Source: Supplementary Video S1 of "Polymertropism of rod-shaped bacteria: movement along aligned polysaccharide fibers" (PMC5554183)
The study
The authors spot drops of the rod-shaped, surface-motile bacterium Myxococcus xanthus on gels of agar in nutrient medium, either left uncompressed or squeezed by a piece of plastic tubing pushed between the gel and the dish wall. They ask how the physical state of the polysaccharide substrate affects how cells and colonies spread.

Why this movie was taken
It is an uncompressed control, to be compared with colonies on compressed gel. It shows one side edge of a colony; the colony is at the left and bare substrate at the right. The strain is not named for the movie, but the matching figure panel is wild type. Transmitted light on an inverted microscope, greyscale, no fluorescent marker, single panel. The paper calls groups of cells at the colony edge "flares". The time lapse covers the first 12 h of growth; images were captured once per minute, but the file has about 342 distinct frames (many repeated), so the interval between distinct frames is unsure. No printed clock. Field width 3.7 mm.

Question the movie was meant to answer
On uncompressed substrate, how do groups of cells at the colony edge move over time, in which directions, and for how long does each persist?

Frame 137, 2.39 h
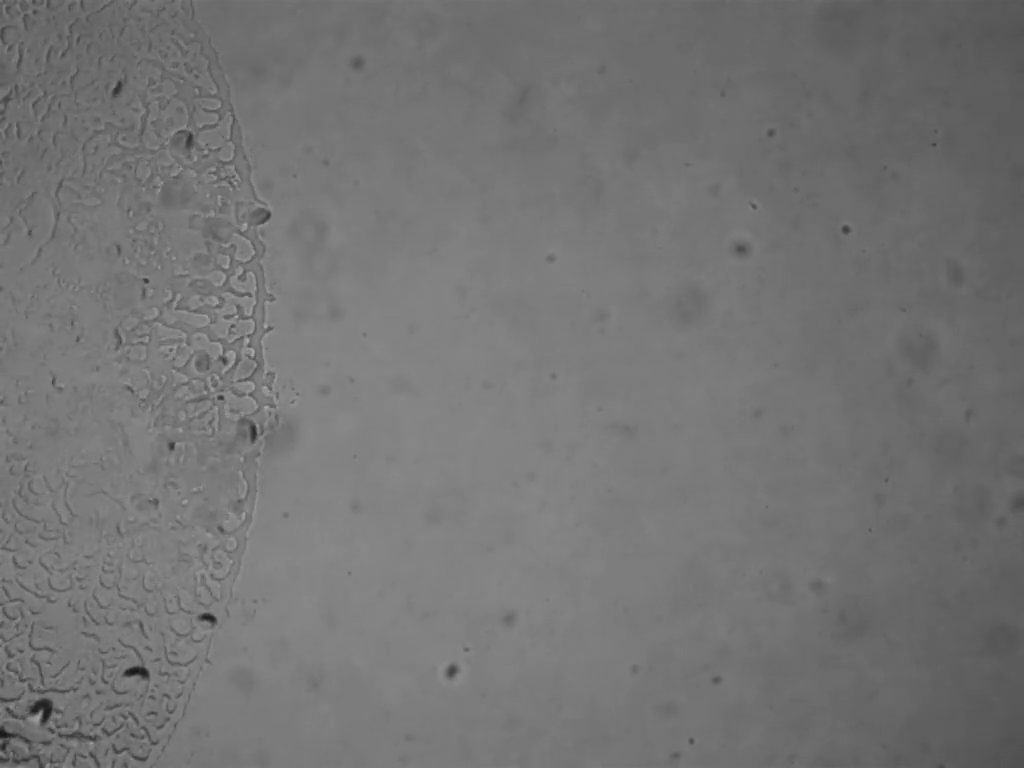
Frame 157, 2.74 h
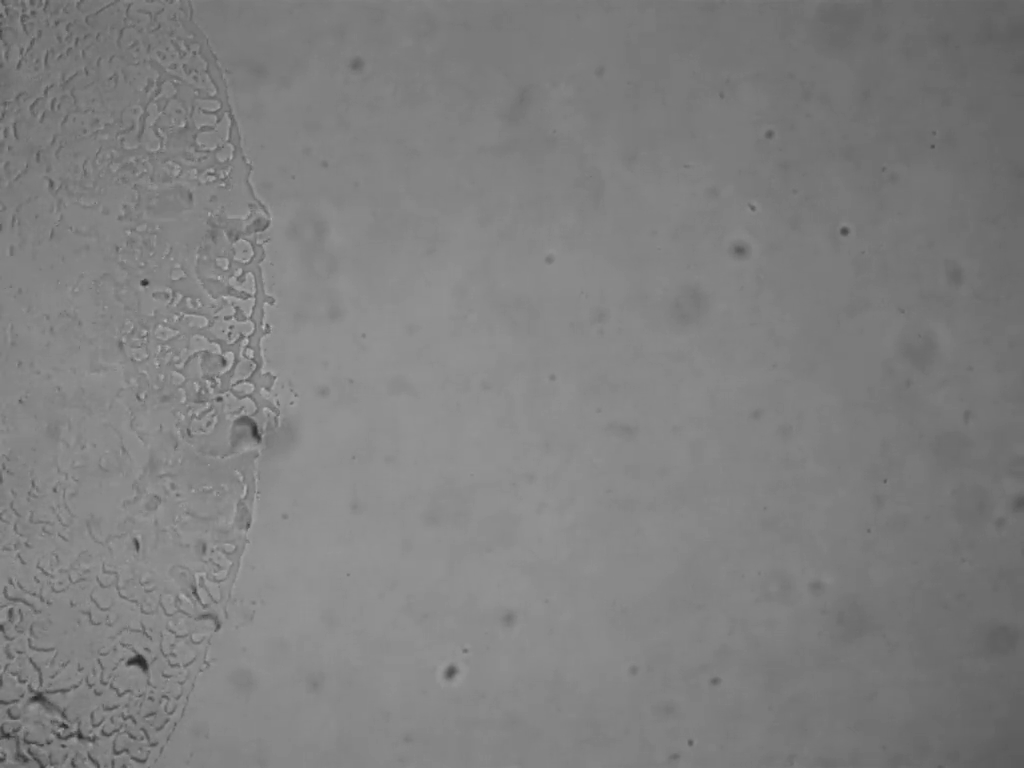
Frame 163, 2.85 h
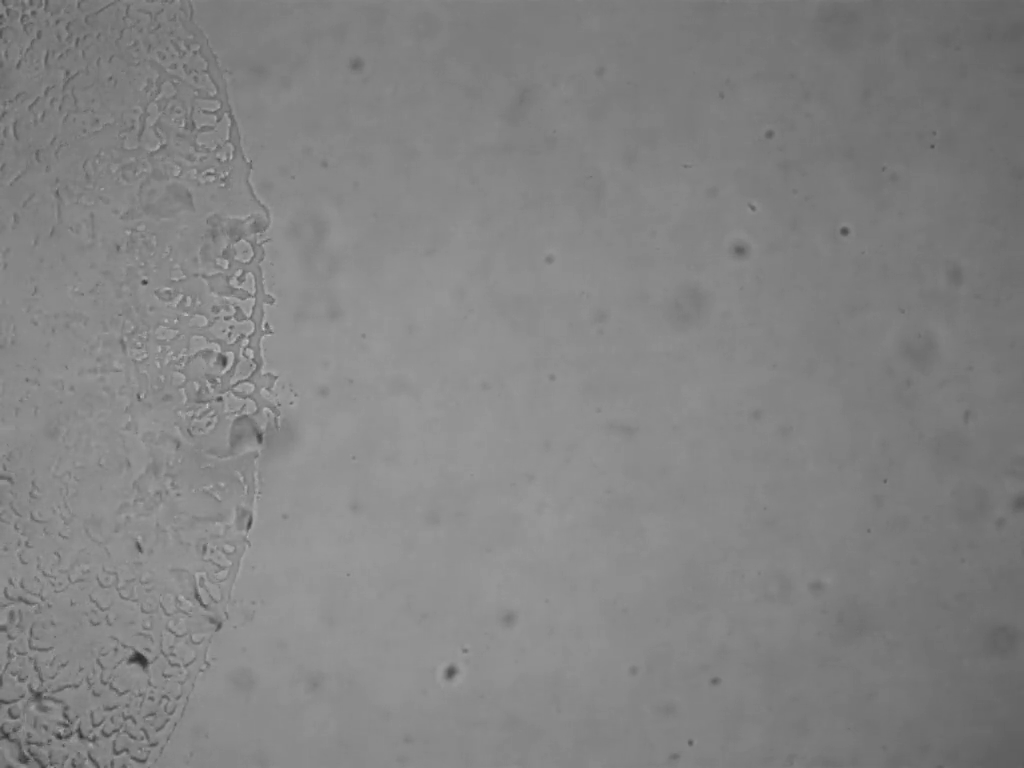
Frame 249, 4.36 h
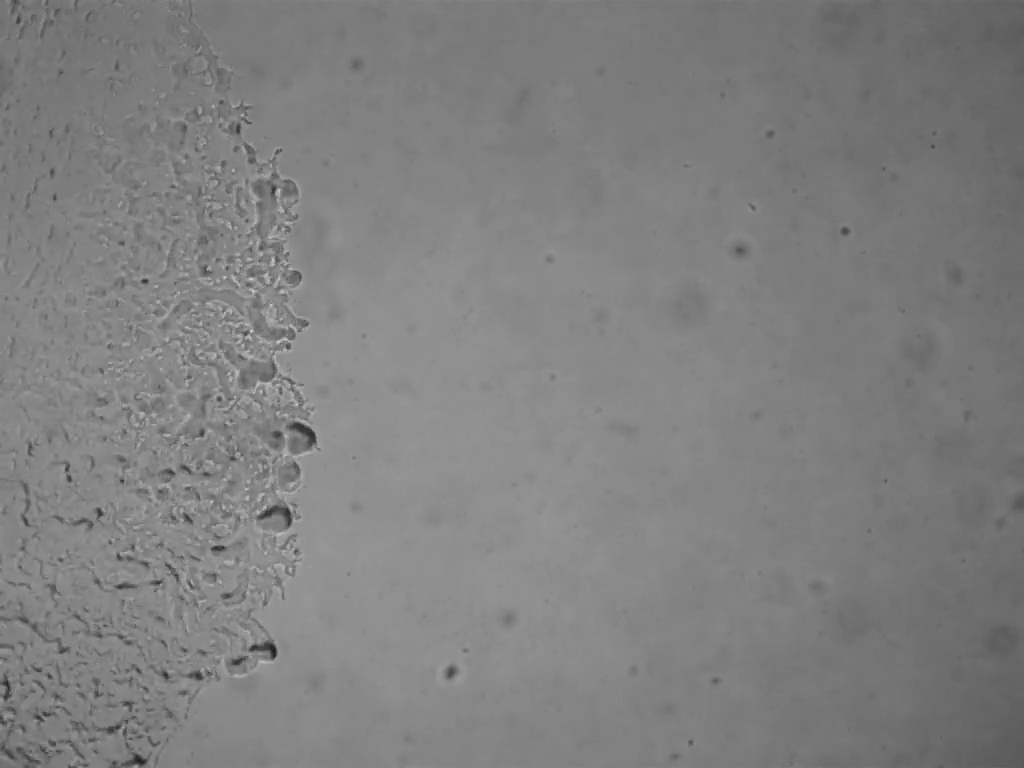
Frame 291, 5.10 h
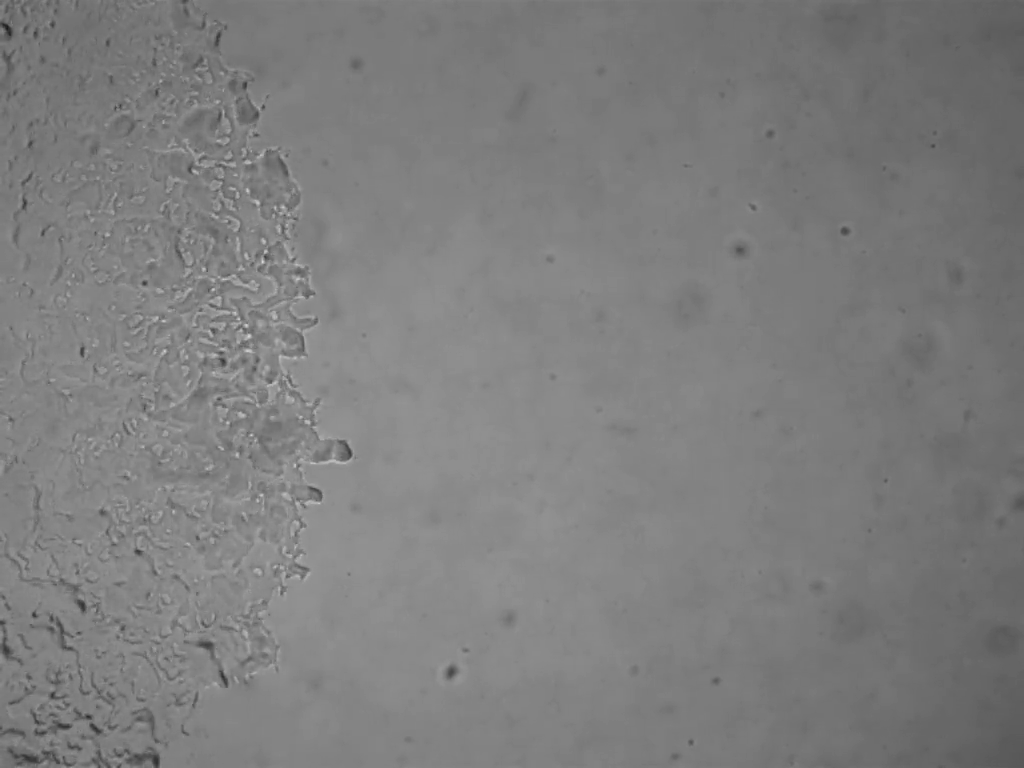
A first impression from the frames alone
Dense clumps parked at the old margin mark the sites of the first large flares about 1-1.5 h later. Seen: by 2.7-2.9 h three clumps sit at the otherwise smooth margin: the arch-shaped one at mid-arc, a smaller one below it, and the hooked one on the lower margin. At 3.1, 3.4, 3.8 and 4.1 h a dark mass stays at nearly the same position along the margin in each case. By 4.36 h the three most prominent heads in the middle and lower arc stand at or very near those positions; the lowest has drifted along the edge. The notes make this link only for the lowest one and otherwise treat the clumps as transient masses that disperse. At least one other head at 4.1 h has no obvious precursor, so clumps may favour sites without being required. Inference: a travelling group is stopped by the drop margin, spreads but stays locally dense, and becomes the reservoir that breaks through once the margin gives way. If so, early internal traffic, rather than random edge instability, sets where flares start.

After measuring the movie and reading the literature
Clumps at colony edge foreshadow three first flares
In one control movie, three of four dense groups of bacteria that stalled at the rim of the drop flattened out, and about an hour or more later the three biggest outgrowths stood at those three places; the same kind of clump led to nothing there at the fourth place, and the other movies do not show the link reliably.

Two decisive tests are missing: labelled clump cells, and many control drops scored blind. The one other control available came out near chance. What follows is a site match in a single movie.

For about three hours M. xanthus stays inside the outline of the drop. Dark, comma-shaped groups glide about within it, and some reach the rim and stop. I unrolled the rim and plotted dark mass along it. Four groups stalled. Three, at 441, 532 and 640 px at 2.6-2.9 h, match the three largest heads at 4.1-4.4 h, at 441, 522 and 647 px. The fourth stayed at the rim longest, yet the nearest head rose about 120 µm away. Four clumps against six heads gives p = 0.012, but against the three big heads only p = 0.10. Masking the mid site, where a fixed smudge sits, leaves a weaker match that is not significant in the deepest band.

The clump does not simply push out. At mid-arc its crest flattens into a pale patch, turns mottled, and a fresh head appears outside it at 3.8 h. At the lower site the crest fades and a second stream feeds the upper of two heads. At the small site the clump pales before a head forms. Most of the excess darkness at the mid and lower sites is lost before it returns. That thick patches supply the cells is an inference. A standing property of the site is a serious rival, because dark mass in the first half hour also correlates with the heads.

The effect is brief. The three sites lead the edge at 4.4 h (37-48 px against a median of 25), but over the whole arc edge advance is never significantly related to clump mass, and the head correlation is gone by about 4.7 h.

The other movies do not confirm it. In the second control the strongest edge mass matches the largest head, but overall 6 of 14 edge peaks match, near chance, and the correlation changes with the window. On the long axis of a compressed colony the match is partly the same clumps seen again. On the short axis, four strong clumps stall in the same way and at most one of four has a head nearby.

The source paper describes flare direction and persistence, not origin; its supplementary images of surface relief were not viewed. The nearest paper opened, on flares across agars and mutants, gives no precursor. What is left as new is modest: three of four stalls, in one drop.

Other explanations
1. Standing site or traffic bias (about 25%): thickness, wetness or film shape draws both early groups and later heads. For: dark mass in frames 1-31 already correlates with heads (r=0.55, no shift as good), partly under the smudge; the lower site receives a second stream. Against: the correlation is weak at frames 61-91 (r=0.17, p=0.16) and 100-120 (r=0.26, p=0.06), and clumps move along the margin before stopping. One movie cannot separate it from the best account.
2. Chance with sites noticed first (about 20%). For: n=4, p=0.10 against the big heads, no edge-advance relation, S2 near chance. Against: 1-11 px agreement for three sites and r=0.68.
3. Imaging artefact (about 5%): brightness changes and a fixed smudge over the mid site. Against: drift about 1 px, early static darkness subtracted, two sites are outside the smudge. For: masking it removes significance in the deepest band.
4. Pre-existing breaks: small spikes lie outside the drop at arc ~375-415 and ~615-630. The first gave only a mass behind the line (380); the second is close to the lower site and is not excluded there.

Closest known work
Nearest opened: PMC8570273 (passages): M. xanthus flares on 1.0-1.5% agar, typically at later intervals, differing among mutants. Same: flares at the swarm edge on agar. Different: no precursor clumps and no prediction of site. Left as new: the 3-of-4 site match in one movie.
PMC5554183 (source, opened): same movies; flare direction and persistence only.
PMC11752065 (opened, passages): stiffer gels give prominent protrusions; no site-by-site origin.
PMC4881031 (opened, passages): cells re-use trails, rafts and tendrils at the edge under a coverslip; similar idea of traffic shaping the edge, no drop margin or clump-to-flare link.
PMC4880591 (opened, passages): review of group movement and slime trails; nothing found on flare sites.
PMC11754464 and PMC2230681: search openings only, not opened. Six searches, titles and abstracts only, so an older paper outside this set may describe it.

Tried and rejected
Edge advance as readout: not significant in 8 of 8 windows. Prediction of later fronts (frames 265-683): none in 6 of 6 windows. One continuous dark mass: rejected at mid and lower sites. Clump as sufficient: rejected by the fourth clump and S4. Clump as necessary: rejected by heads at 205 and 479. S3 as confirmation: not accepted. A check showed only one movie and a check failed for lack of its file; the measurements were redone in checks.

